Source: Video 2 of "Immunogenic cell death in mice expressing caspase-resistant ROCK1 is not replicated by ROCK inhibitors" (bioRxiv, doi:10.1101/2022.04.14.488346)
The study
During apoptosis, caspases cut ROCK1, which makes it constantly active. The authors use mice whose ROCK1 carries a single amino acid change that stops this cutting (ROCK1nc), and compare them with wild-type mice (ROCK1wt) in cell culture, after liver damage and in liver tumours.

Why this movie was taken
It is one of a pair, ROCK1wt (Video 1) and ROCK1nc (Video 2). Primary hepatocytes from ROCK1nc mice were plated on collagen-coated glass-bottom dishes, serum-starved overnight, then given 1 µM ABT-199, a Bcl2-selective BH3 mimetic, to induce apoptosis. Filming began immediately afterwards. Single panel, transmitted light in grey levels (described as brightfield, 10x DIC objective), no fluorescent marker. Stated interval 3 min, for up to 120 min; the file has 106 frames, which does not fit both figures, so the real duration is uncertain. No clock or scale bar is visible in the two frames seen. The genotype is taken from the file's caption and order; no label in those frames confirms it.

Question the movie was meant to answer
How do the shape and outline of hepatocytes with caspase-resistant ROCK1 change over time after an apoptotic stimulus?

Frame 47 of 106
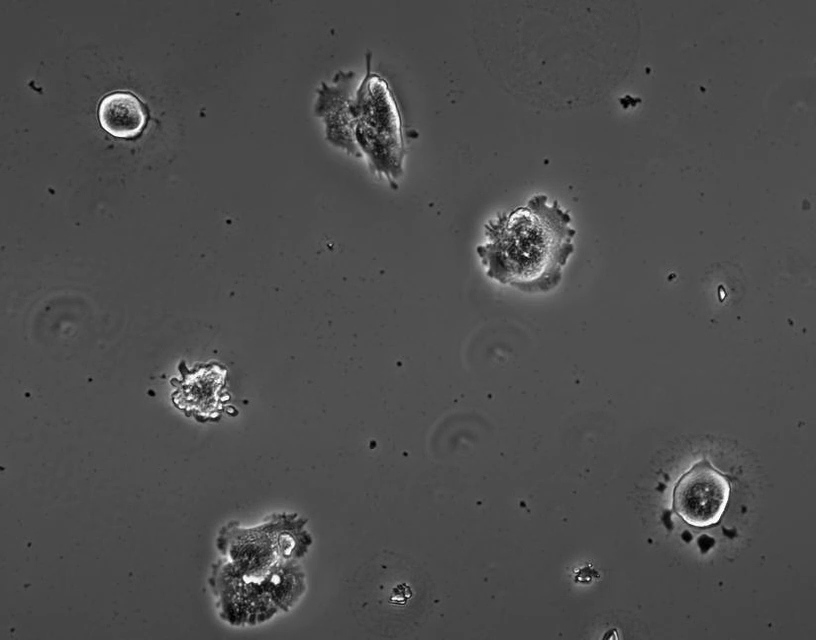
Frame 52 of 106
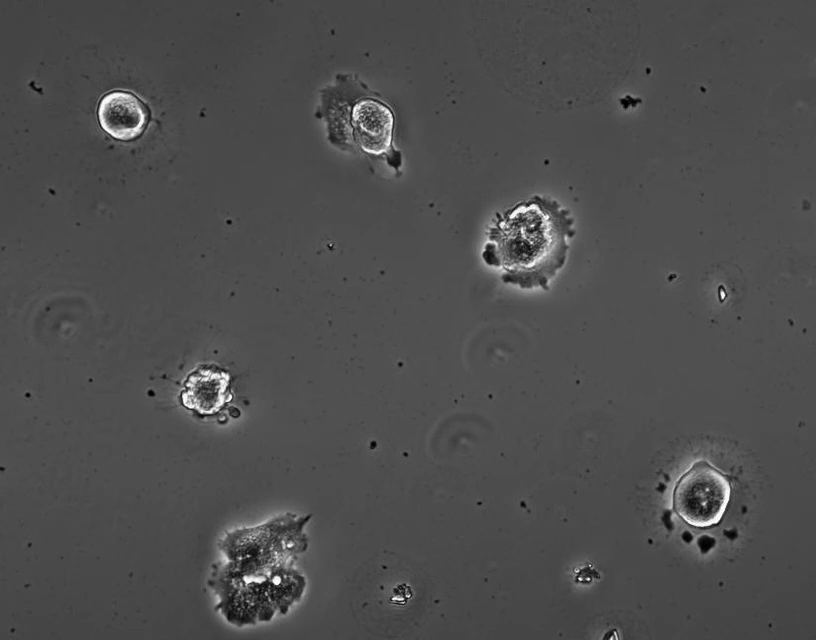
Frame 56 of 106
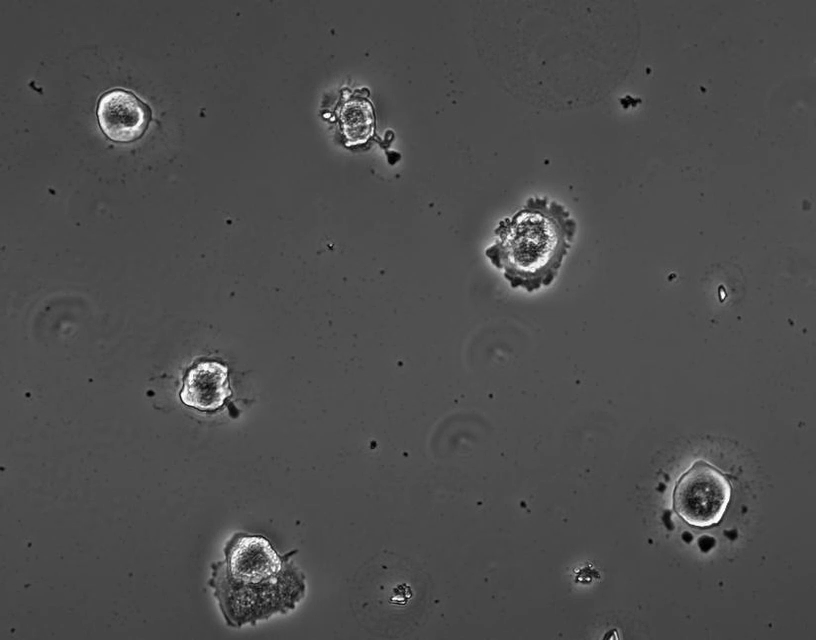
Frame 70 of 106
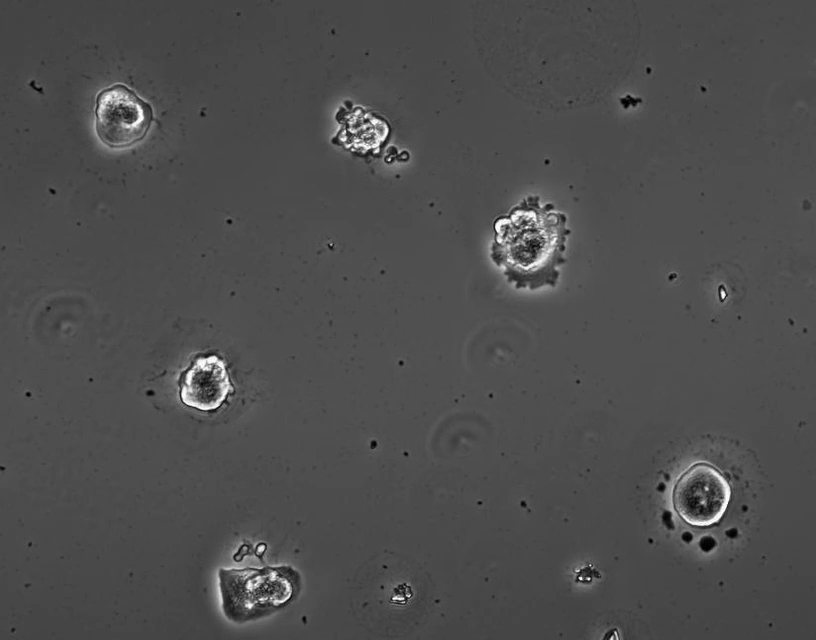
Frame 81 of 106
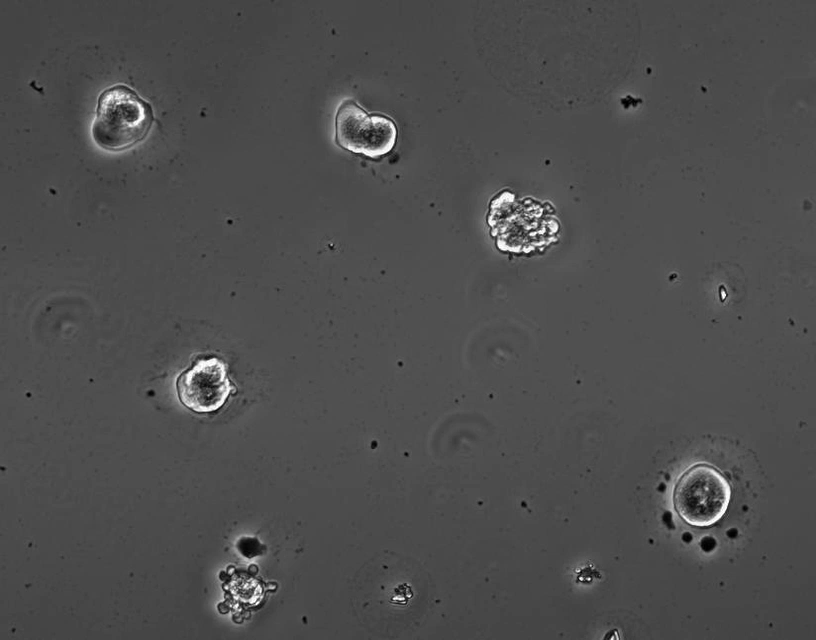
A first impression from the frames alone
One cell blebs on one side while spreading a thin lamella on the opposite side. Seen: refractile blebs grow on one side from about frame 58-61, while the opposite flat fringe widens through about frames 61-67, then withdraws by about frames 70-76. Established: spread lamellae usually need actin assembly and adhesion, while blebs reflect cortical pressure, and Rac and Rho outputs often oppose one another. Inference: execution-phase contraction may start as a spatially restricted domain, or remaining adhesions may keep one side protrusive. The fringe could instead be pushed out passively by fluid from the contracting side.

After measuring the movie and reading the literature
Blebs and spreading may belong to different cells
What looked like one dying liver cell bubbling on one side and spreading on the other is more likely a small clump in which one cell dies before its neighbour, although the separate cells could not be counted directly.

The test that would settle this finding, counting the cells in the focal object, cannot be done: its nuclei are not resolved, and there is no marker for caspase, actin, adhesion, Rho or Rac. What follows about cause is inference.

The movement itself is seen. Blebs grow on the left from frames 56-57 while the right edge advances from about 53 to 68, with the bright body boundary nearly still and background drift negligible. The mask edge at 0 degrees goes from 47.5 to 69.5 px. A second measure agrees (1.14 +/- 0.15 px/frame); a third gives no advance, apparently because it follows a crevice inside the fringe. The fringe collapses in one frame, 68 to 69. It is not a footprint exposed by a shifting body. This happened in 1 of 6 objects followed in the main movie.

The first reader assumed one cell. In these dishes groups can die one member at a time. The lower-left pair, with two pairs of nuclei, does so: one half blebs at frames 30-36 and the other stays flat until 43-45. In one wild-type group a sheet spreads from about 1450 to 6000 px beside a blebbing body, then collapses at 59-60 with fresh blebs. The focal object has a similar sequence: shrinkage from 42-43, one-sided blebs, sudden collapse at 69, blebs all round, and a multi-lobed end. None of 5 isolated cells viewed extended an opposing lamella.

Other counts limit this. Sheets spread in 3 of 3 wild-type groups examined, but only 1 of 3 then collapsed a second time; in the other two the sheets came after the group had contracted. None of the three other large objects in the mutant movie showed a clear outward advance. One isolated cell began contracting and blebbing on one side, although its opposite fringe shrank. Area steps do not separate single cells from groups. I therefore put staggered death in a group at about 70%, and one cell split into a contracting and a protruding sector at about 18%.

Sheets beside blebbing bodies occur in both genotypes, so the pattern cannot be credited to the ROCK1 mutation. Figure 1, the figure of this experiment, and the passages searched do not report it. The nearest paper opened shows lamellipodia in neighbours of apoptotic MDCK cells. What is left as new is the outward direction in a sparse hepatocyte group, if the focal object is one.

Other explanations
(a) One cell, with a contracting sector and a protrusive sector: about 18%. For: continuous outline, no certain second nucleus; an isolated binucleate cell (top left) contracts and blebs first at its upper left at frames 18-23 while the opposite fringe lingers, so one-sided onset occurs in a single cell; sheets in 2 Video 1 groups have no later collapse. Against: that isolated fringe shrinks instead of advancing, and 0 of 5 isolated cells show an opposing advance. (b) Adhesions merely hold the fringe while the body contracts: about 6%. It fits the still bottom fringe, not the outward right edge. (c) Passive outflow from the contracting side: about 4%. Against: thin ribbed fringe, advance over about 15 frames starting before the blebs, one-frame retraction; pressure itself was not measured. (d) Body shift over a fixed footprint: about 1%. (e) Drift, focus or repeated frames: under 1%. Why a neighbour would spread (released contact or tension, or the spreading already under way at frames 1-41) is undecided.

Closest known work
Nearest: PMC7810754 (opened by keyword). In MDCK monolayers, neighbours of apoptotic cells extend Rac1-dependent basal lamellipodia as caspase-3 rises in the dying cell. Same, if the preferred reading holds: a live neighbour of a dying cell protrudes. Differs: there the lamella goes towards and under the dying cell in a confluent sheet; here the fringe advances outward onto free substrate from a sparse hepatocyte group. Only that setting and direction is left as new. PMC8087448 (opened by keyword): ROCK1wt MEFs contract and bleb, ROCK1nc MEFs collapse with weak force; no one-sided blebbing with protrusion in the passages read. PMC9740421 (opened by keyword): journal version of the source, same hepatocyte statement. PMC8085119 (not opened): abstract only, neighbouring blastomeres eliminate apoptotic cells.

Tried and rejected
First kymographs were centred too low, redone in a check. A third edge finder gave no advance (0.13 +/- 0.21 px/frame); set aside because it locked on a crevice inside the fringe. Corpse-size comparison failed on controls (86 and 334 px for a clearly visible corpse), so it is not used to count cells. Counting focal nuclei was inconclusive. The central refractile arc as proof of a bile canaliculus was rejected: an isolated cell has a similar bright spot. Counting area steps does not separate single cells from groups: the isolated top-left cell gives drops at 17-18 and 23, the pair also gives a false-looking drop at 21, and thin edges are undersegmented. "Isolated cells contract all round" was too strong and is withdrawn: the top-left cell begins one-sidedly. Outward spreading as a general property of groups was withdrawn: no clear advance in the other three large objects of the main movie.

